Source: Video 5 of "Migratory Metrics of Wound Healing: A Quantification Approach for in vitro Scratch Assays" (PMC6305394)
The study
The authors combine the scratch assay with live imaging. A confluent layer of cultured cells is kept without serum for 24 h, scraped in a straight line with a 200 µl pipette tip, washed and filmed. From the films they measure each cell's displacement, velocity and number of nearest neighbours, to describe how cells migrate in different media.

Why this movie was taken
It is one of a set filming three human high-grade serous ovarian cancer cell lines (A4, OVCA420, OVCAR3) with and without serum. This one shows OVCA420 with serum, as labelled. The proliferation inhibitor mitomycin C is listed for the serum-free movies but not mentioned for this one, so its use here is unsure. Single greyscale view with no fluorescent marker mentioned; the protocol uses a 10X objective and a 30 min interval. The printed clock (top right) runs from 0 to about 16 h. Scale bar 500 µm.

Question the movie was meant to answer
How do OVCA420 cells at and behind the edges of a scratch move, singly or together, when serum is present?

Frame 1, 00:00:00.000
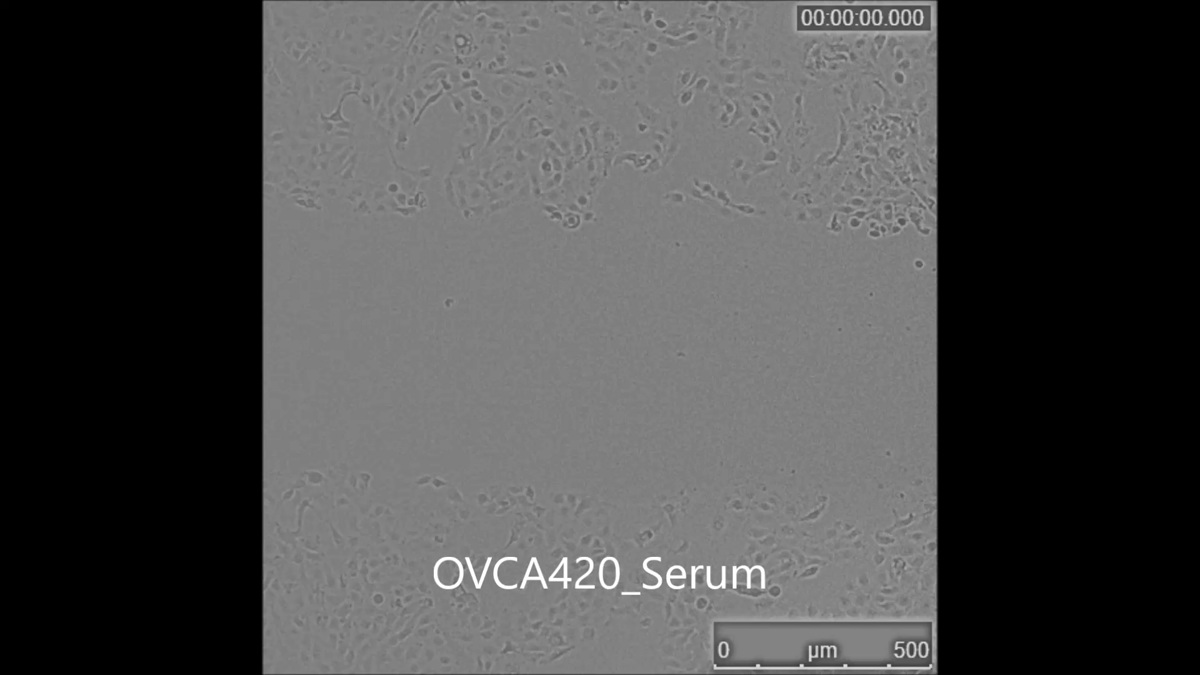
Two sheets of OVCA420 cells, an epithelial ovarian cancer line, now face each other across bare substrate about 600 µm wide, where the pipette tip removed their neighbours. In epithelial sheets generally, losing contact on one side frees a cell to polarise: Rac and Arp2/3 drive an actin-rich lamellipodium into the space, integrins grip the substrate and myosin pulls the body forward. Cadherin junctions can transmit that pull to the rows behind, so the sheet advances together; weaker junctions let cells leave singly. Serum supplies growth factors and lipids such as LPA that stimulate motility, plus adhesive proteins such as fibronectin, and can also restart division after starvation. The experiment asks which mode these cells use, and how far behind the edge movement extends.

At time zero the cells look freshly injured rather than migratory. Both margins are ragged, with no obvious broad lamellipodia at this magnification. Rounded, strongly refractile cells cluster along the upper margin, especially in the close-up, probably detached or retracted by the scrape, though some could be dying or mitotic. Elsewhere most cells are flat and faint, so still spread and attached, with some spindle-shaped. The upper sheet also contains cell-free patches, so some cells behind the margin already have free edges and few neighbours.

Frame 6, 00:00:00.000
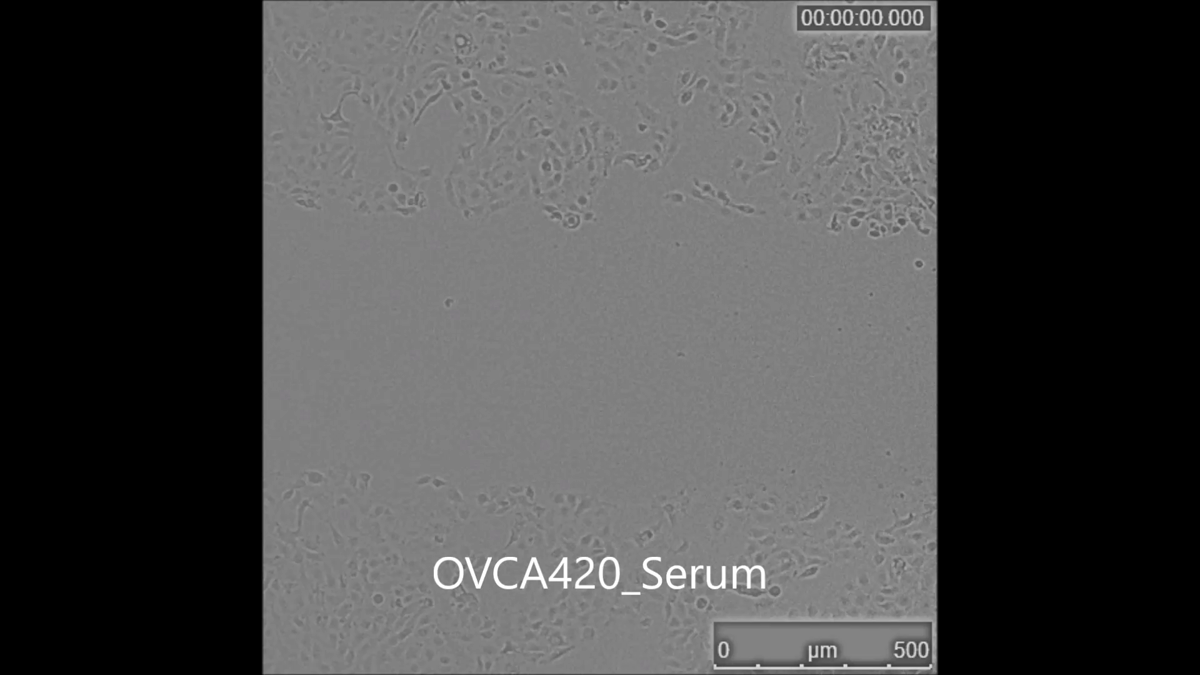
The cells have not moved or changed shape: the clock still reads zero, and each cell along both margins keeps its outline and position, as do the rounded cells at the upper edge. This is the same biological moment held on screen, so the stillness says nothing about how quickly OVCA420 cells respond to the scratch or to serum. In particular, it cannot be read as a lag before migration, although in other epithelial sheets edge cells often need time to respread and polarise after scraping.

The unchanged view does serve as the baseline. The test of whether the rounded cells were only detached or retracted, rather than dying or dividing, is still to come: survivors should flatten again, dividing cells should yield two daughters, and dying cells should bleb, shrink or float away.

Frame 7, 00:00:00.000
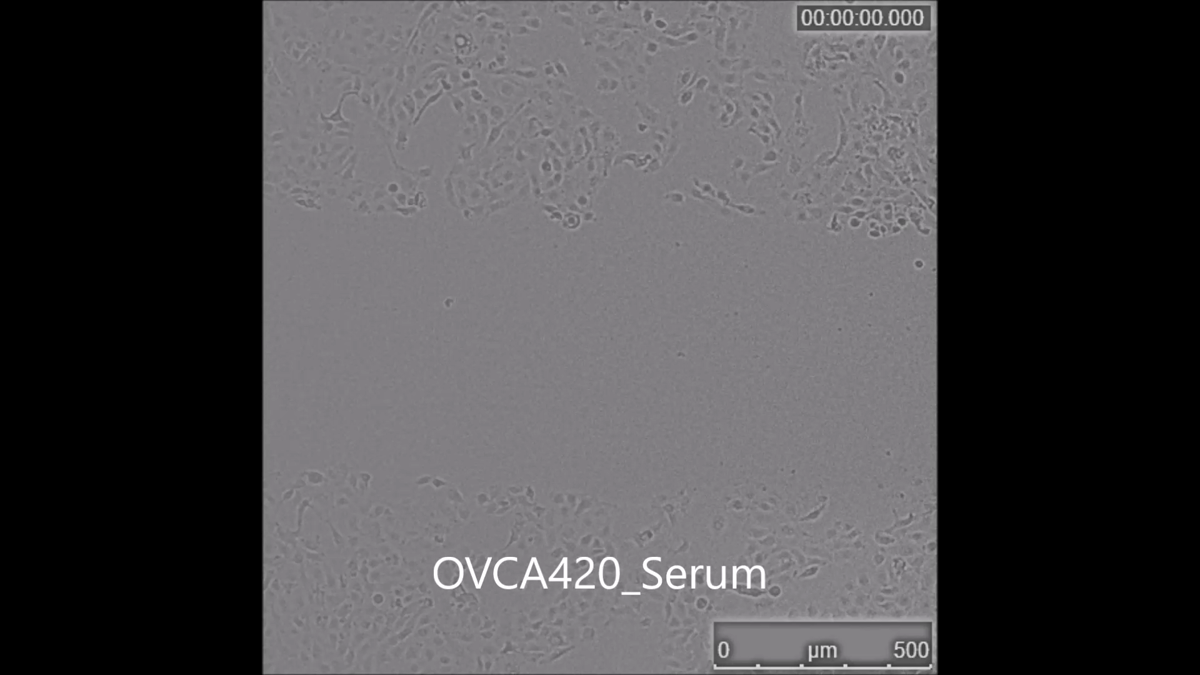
The OVCA420 cells are still at time zero: the clock has not advanced, and every cell along both margins, including the rounded group at the upper edge and the isolated round cell in the gap, keeps its shape and place. No biological time has passed, so the repeat tells us nothing about how soon edge cells polarise or whether serum speeds them, and the earlier baseline stands.

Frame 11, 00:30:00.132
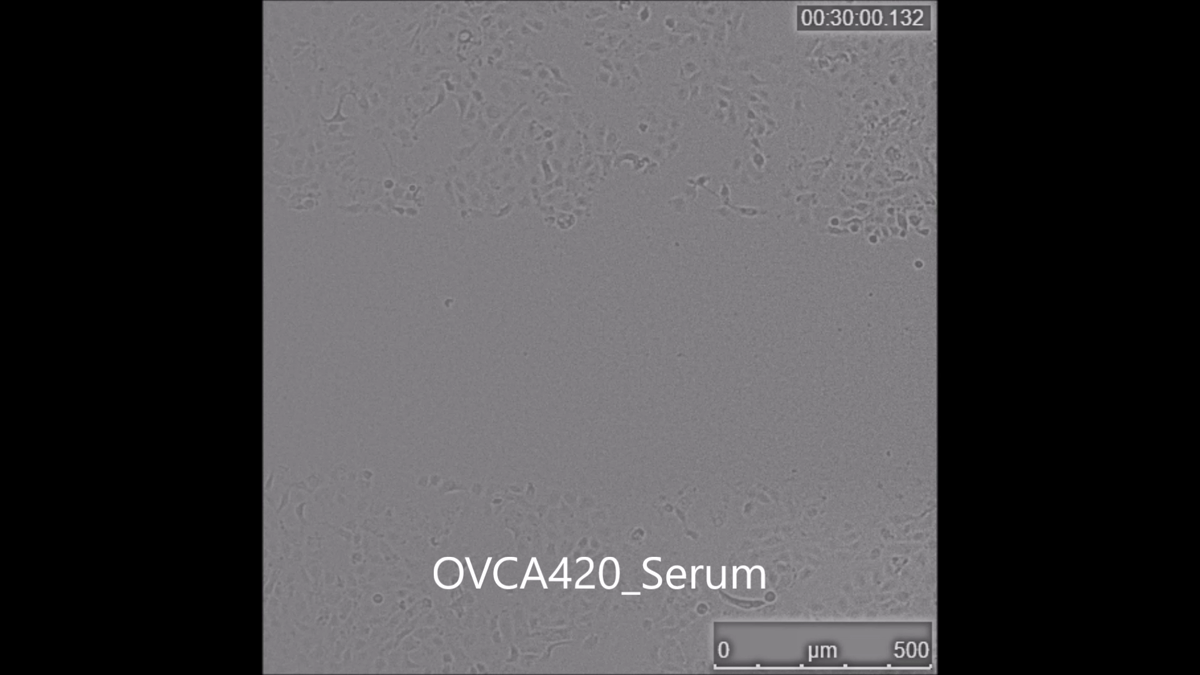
OVCA420 cells near both margins are reshaping and probably respreading before the sheets advance: after 30 minutes the gap is about as wide as before. In the lower sheet, the spindle-shaped cell at the edge and several neighbours have lost their sharp, thick outlines and become faint, as expected when a cell flattens by pushing out actin-driven protrusions and forming new integrin adhesions. A slight focus change may exaggerate this, since contrast falls across much of both sheets.

The changes in individual shape are more secure. Near the upper margin, a compact row of cells has loosened, with thin processes now spanning the spaces between them. These cells are rearranging while staying linked, though the processes could be protrusions or stretched contacts. Many rounded cells at the upper edge remain round, as does the isolated cell in the gap, so their fate is unresolved. No cell has clearly migrated into the space, so it is too early to call the movement single or collective.

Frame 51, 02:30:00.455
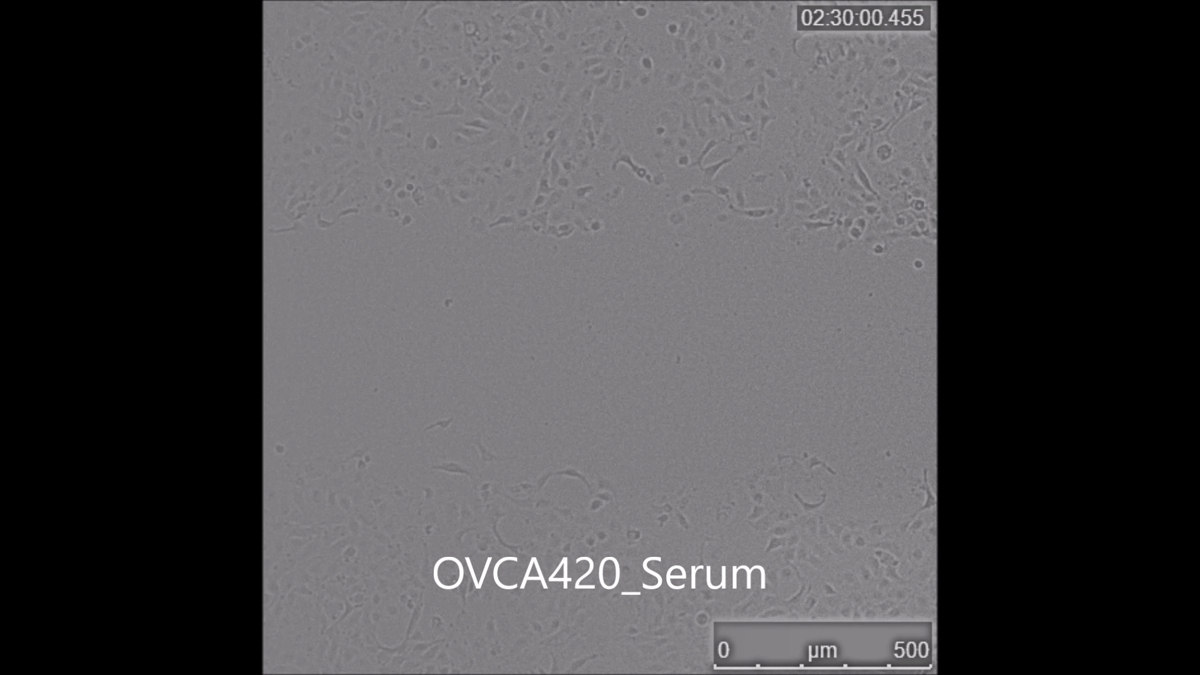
The OVCA420 cells have begun to invade the gap, the lower sheet faster than the upper. From about 1.5 h, elongated cells emerge ahead of the lower margin, and by 2.5 h the foremost lies roughly 130 µm beyond the original edge with bare substrate around it. That suggests individual leaders or loosely joined cells, although very thin lamellae or tethers could be invisible here. Some frontline cells are crescent-shaped, probably with a thin, Rac-driven lamella beside a thicker body. The upper margin gains only a few tens of micrometres.

Several cells in the upper sheet's rounded cluster have been replaced by spindle shapes, consistent with respreading after detachment or retraction. Others stay round, and the isolated cell in the gap has not moved, so it may be non-viable or only poorly attached. Cells behind this margin also elongate and change neighbours, so movement is not confined to the front row. Yet one chain near the edge keeps its connecting process while neighbours rearrange, so some contacts persist.

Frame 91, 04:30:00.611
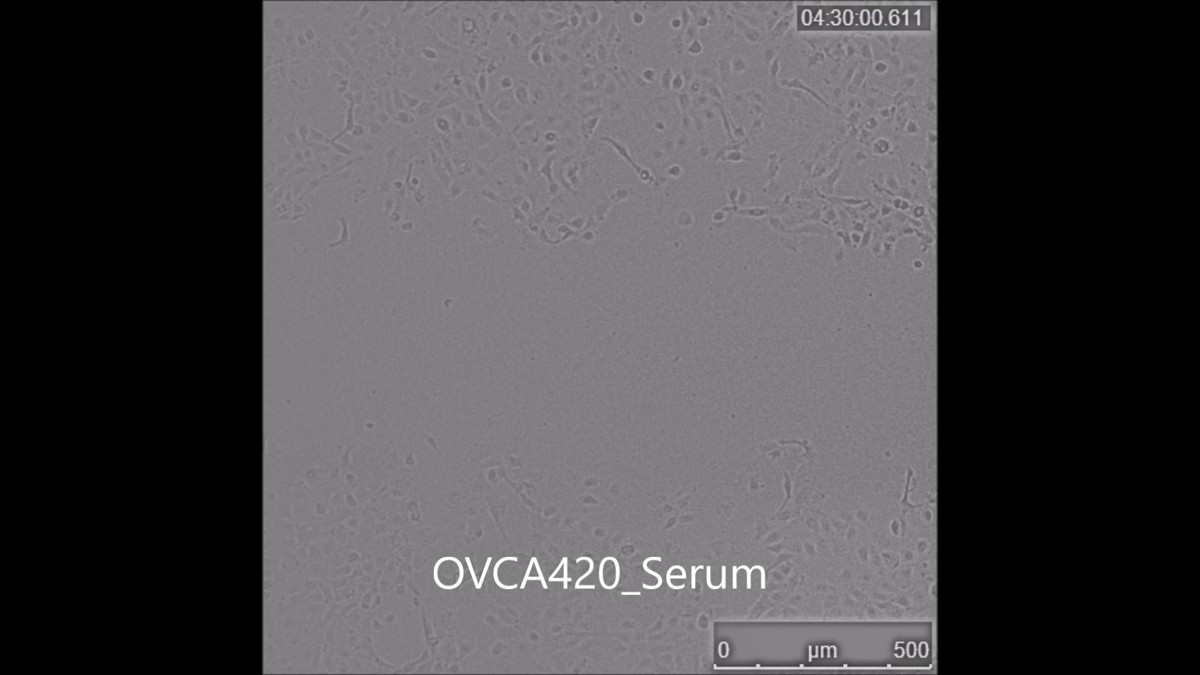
The OVCA420 cells stay very motile, but little of that movement turns into closure: the mean gap has hardly narrowed since 2.5 h. The lower sheet's early burst has not been sustained. Its foremost cell is no longer visible at its earlier lead, and the elongated cell now nearest there lies about 40 µm farther back, suggesting it retreated or was replaced. Elsewhere on that margin, an arched cell advances about 30 µm, while others elongate across the edge, so progress is cell by cell. The upper sheet also releases a leader: a long edge cell pulls in its rear by 3 h, leaves the margin alone, and by 4.5 h is stretched out about 80 µm ahead of its old edge. Near the refractile cluster, flatter, fainter cells probably spread lamellae, and one round cell appears to have respread.

Within the upper sheet, one spindle cell travels about 60 µm away from the gap, and another stretches backward while still attached to a round cell. A chain of cells aligns near the edge by 4 h, then separates within 30 minutes. Contacts thus range from brief to persistent, and they transmit little shared direction; serum may promote motility without orienting it. The isolated round cell remains inert.

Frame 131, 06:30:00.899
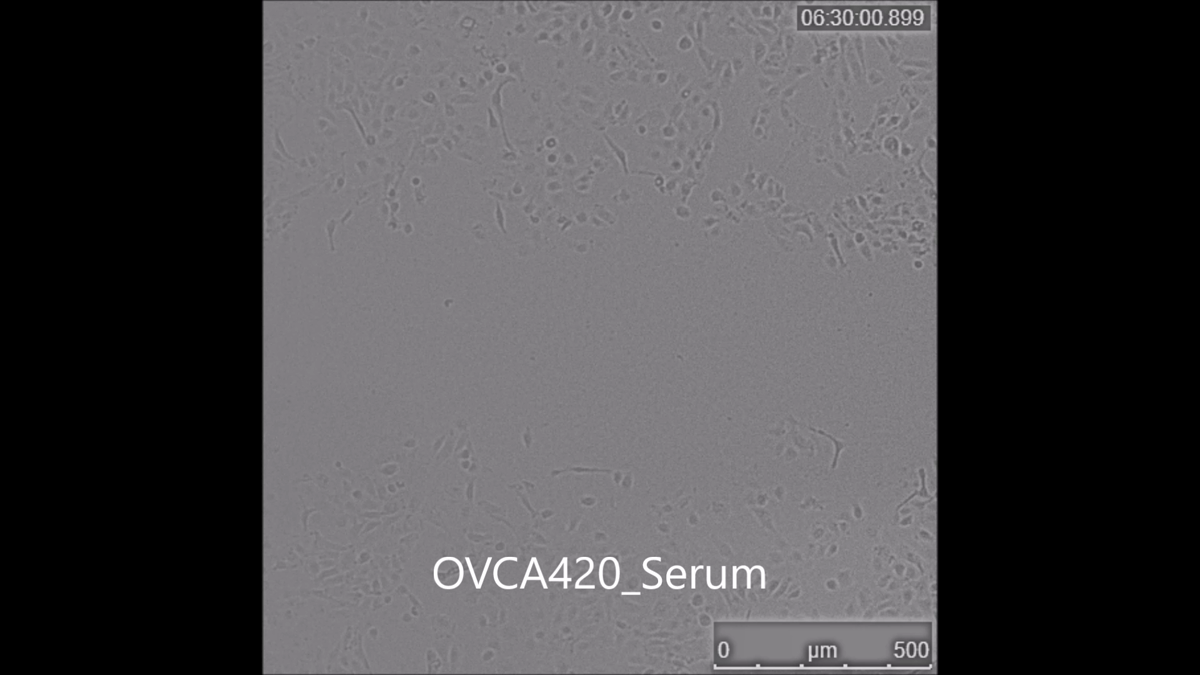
The OVCA420 cells are closing the gap again, mostly as loose groups and single cells rather than as continuous sheets. From the lower sheet, a small group around the former arched cell pushes the local front forward roughly 50 µm. Farther along, a short file and a lone spindle cell advance, while another long cell lies parallel to the edge, so polarity remains mixed.

In the upper sheet, long cells lying along the margin give way to shorter, steeper ones, and a spindle cell now points into the gap beside the refractile cluster. Nearby, scattered cells gather into a compact patch while bare substrate opens behind them: the cells are redistributing, and those behind are not filling every space. The spindle cell and its round neighbour, in contact since about 2 h, move apart at 6 h, yet a thin process still joins them. Some contacts therefore last for hours, probably as adhesive tethers, without making the whole sheet move together.

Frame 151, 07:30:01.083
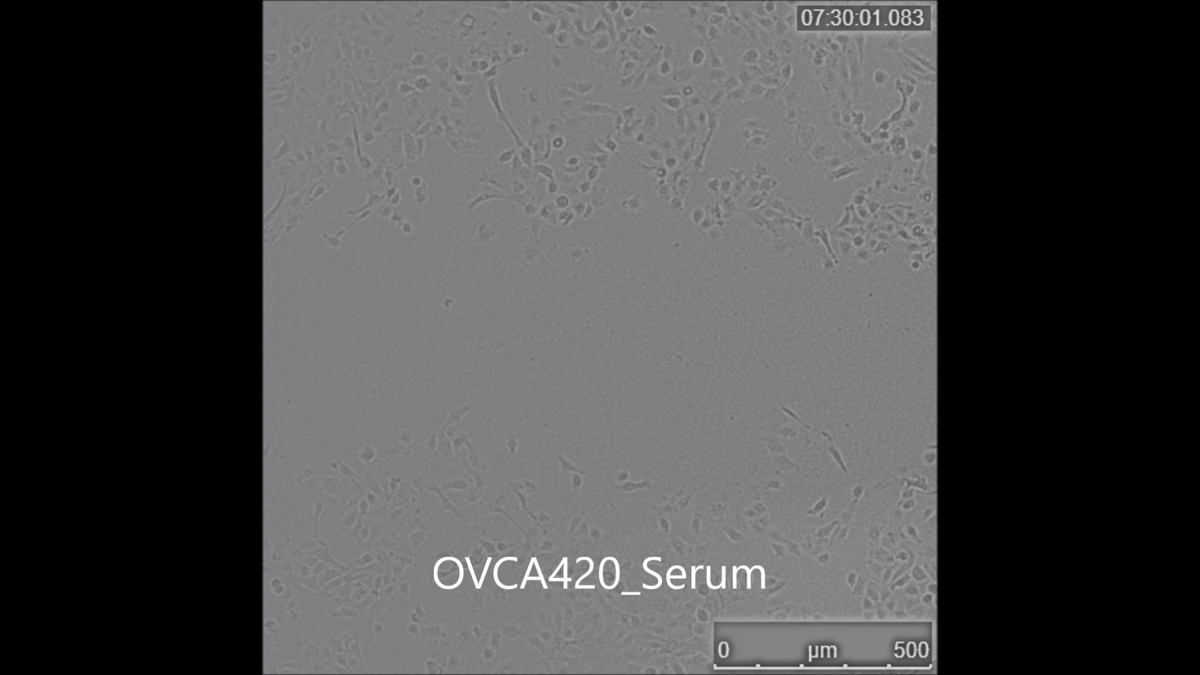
The OVCA420 cells are still advancing unevenly: the lower sheet makes small local gains while much of the upper sheet rearranges in place. At two points on the lower margin, the foremost cells extend a further 30–50 µm. Where the arched cell led, two slender bodies now lie in line, joined by a fine thread. They could be a leader tethered to its follower, or one strongly stretched cell. Nearby, the long cell lying along the edge disappears within the last half hour, leaving shorter shapes, probably after actomyosin pulled in one end.

At the upper margin, a spindle cell that pointed into the gap gives way to one lying along it, and another swings sideways, so free space alone does not hold polarity steady. The long-lived tether is no longer visible after 7 h: the two cells stayed joined for about 5 h, only the last hour by a thin thread. Beside the refractile cluster, cells align into a strand while the patch behind stays open. A newly rounded, bright cell near the edge could be entering mitosis; two daughters would confirm it.

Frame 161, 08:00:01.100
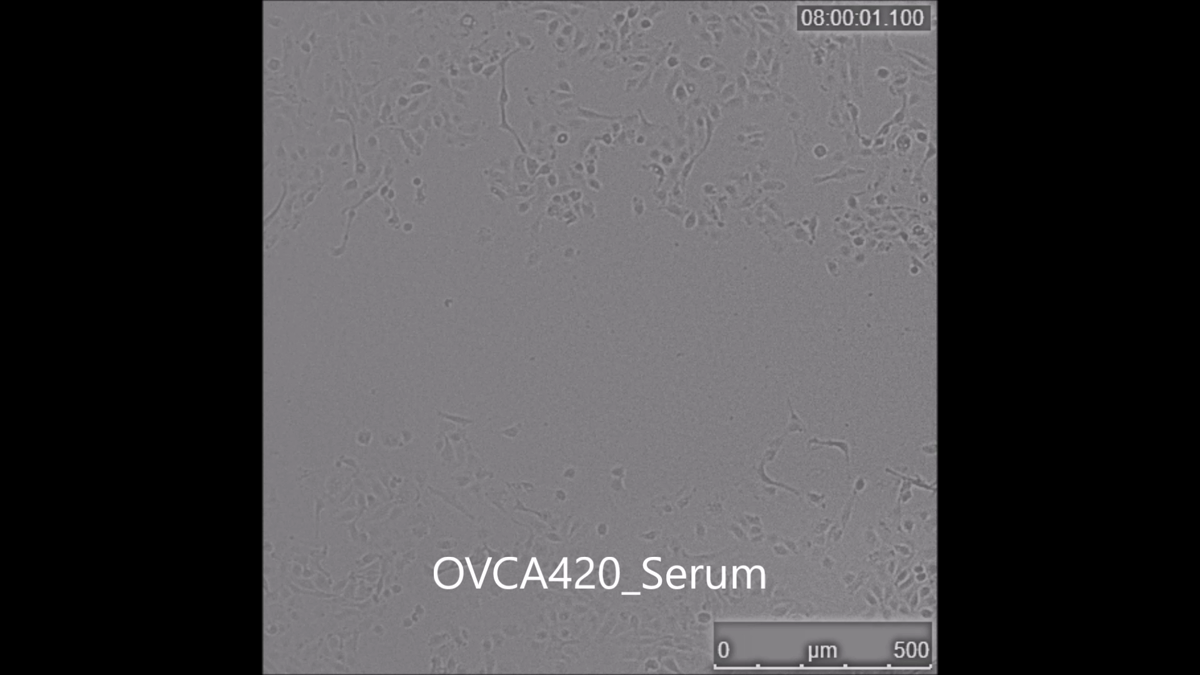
The OVCA420 cells at the lower margin push forward while several let go of their neighbours, so the advance stays largely individual. Two frontline cells, one round and one now triangular, move about 30–40 µm into the gap in 30 minutes. Another that had pointed into the gap now lies across the front, apart from the group behind. The thread joining the slender pair is no longer visible, and two separate, reshaped bodies lie near its former ends, favouring leader and follower over one stretched cell.

The upper margin gains little: one spindle cell pointing into the gap is gone, and a compact cell now sits alone just ahead, possibly the same cell after detaching. The isolated round cell, fixed for 7 h, finally shifts: a slender cell from the refractile cluster now touches it, and it lies about 15 µm farther into the gap. It may have begun to crawl, or its new neighbour may be moving it. Farther back, a stretched cell still bridges an open patch. The possible mitotic cell has given way to a tight cluster of small cells, which fits division or respreading; a pair of daughters cannot be singled out.

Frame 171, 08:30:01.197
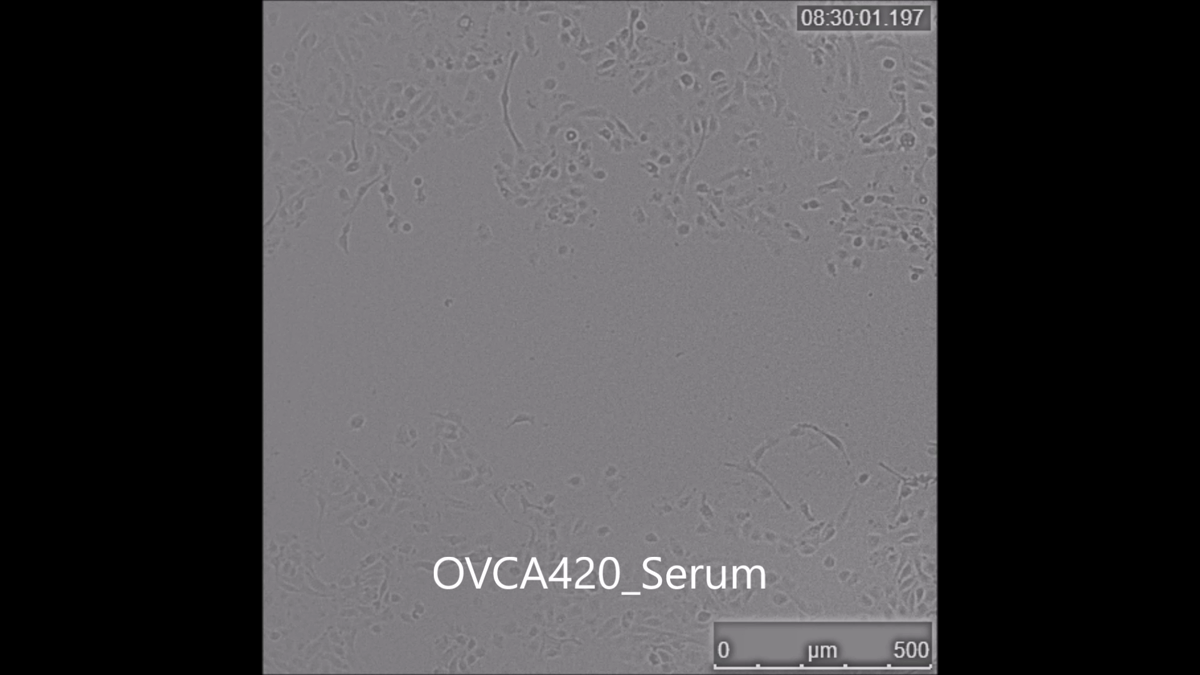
The OVCA420 cells exchange contacts quickly, and the lower sheet's boldest protrusion is lost. The foremost cell had pointed into the gap; its tip is gone, and the local front now sits about 50 µm farther back. In its place, an arch of cells runs across the front, apparently touching the crescent-shaped neighbour end to end. A lamellipodium probably failed to hold and was pulled in by myosin, while the new contact may be turning polarity sideways. Elsewhere on that margin, two separate frontline cells still gain about 25–35 µm, so individual advance continues.

In the upper sheet, a chain reaching into the gap thins or breaks, leaving a spindle cell nearly alone. The once-isolated round cell moves another 15 µm or so into the gap with its flatter companion still against it, so its shift is sustained, though which of the two provides the traction is unclear. Farther back, the stretched cell straightens and its upper end no longer visibly reaches its neighbours, suggesting one anchor was released. A round cell in an open patch is replaced by flatter shapes, which fits respreading.

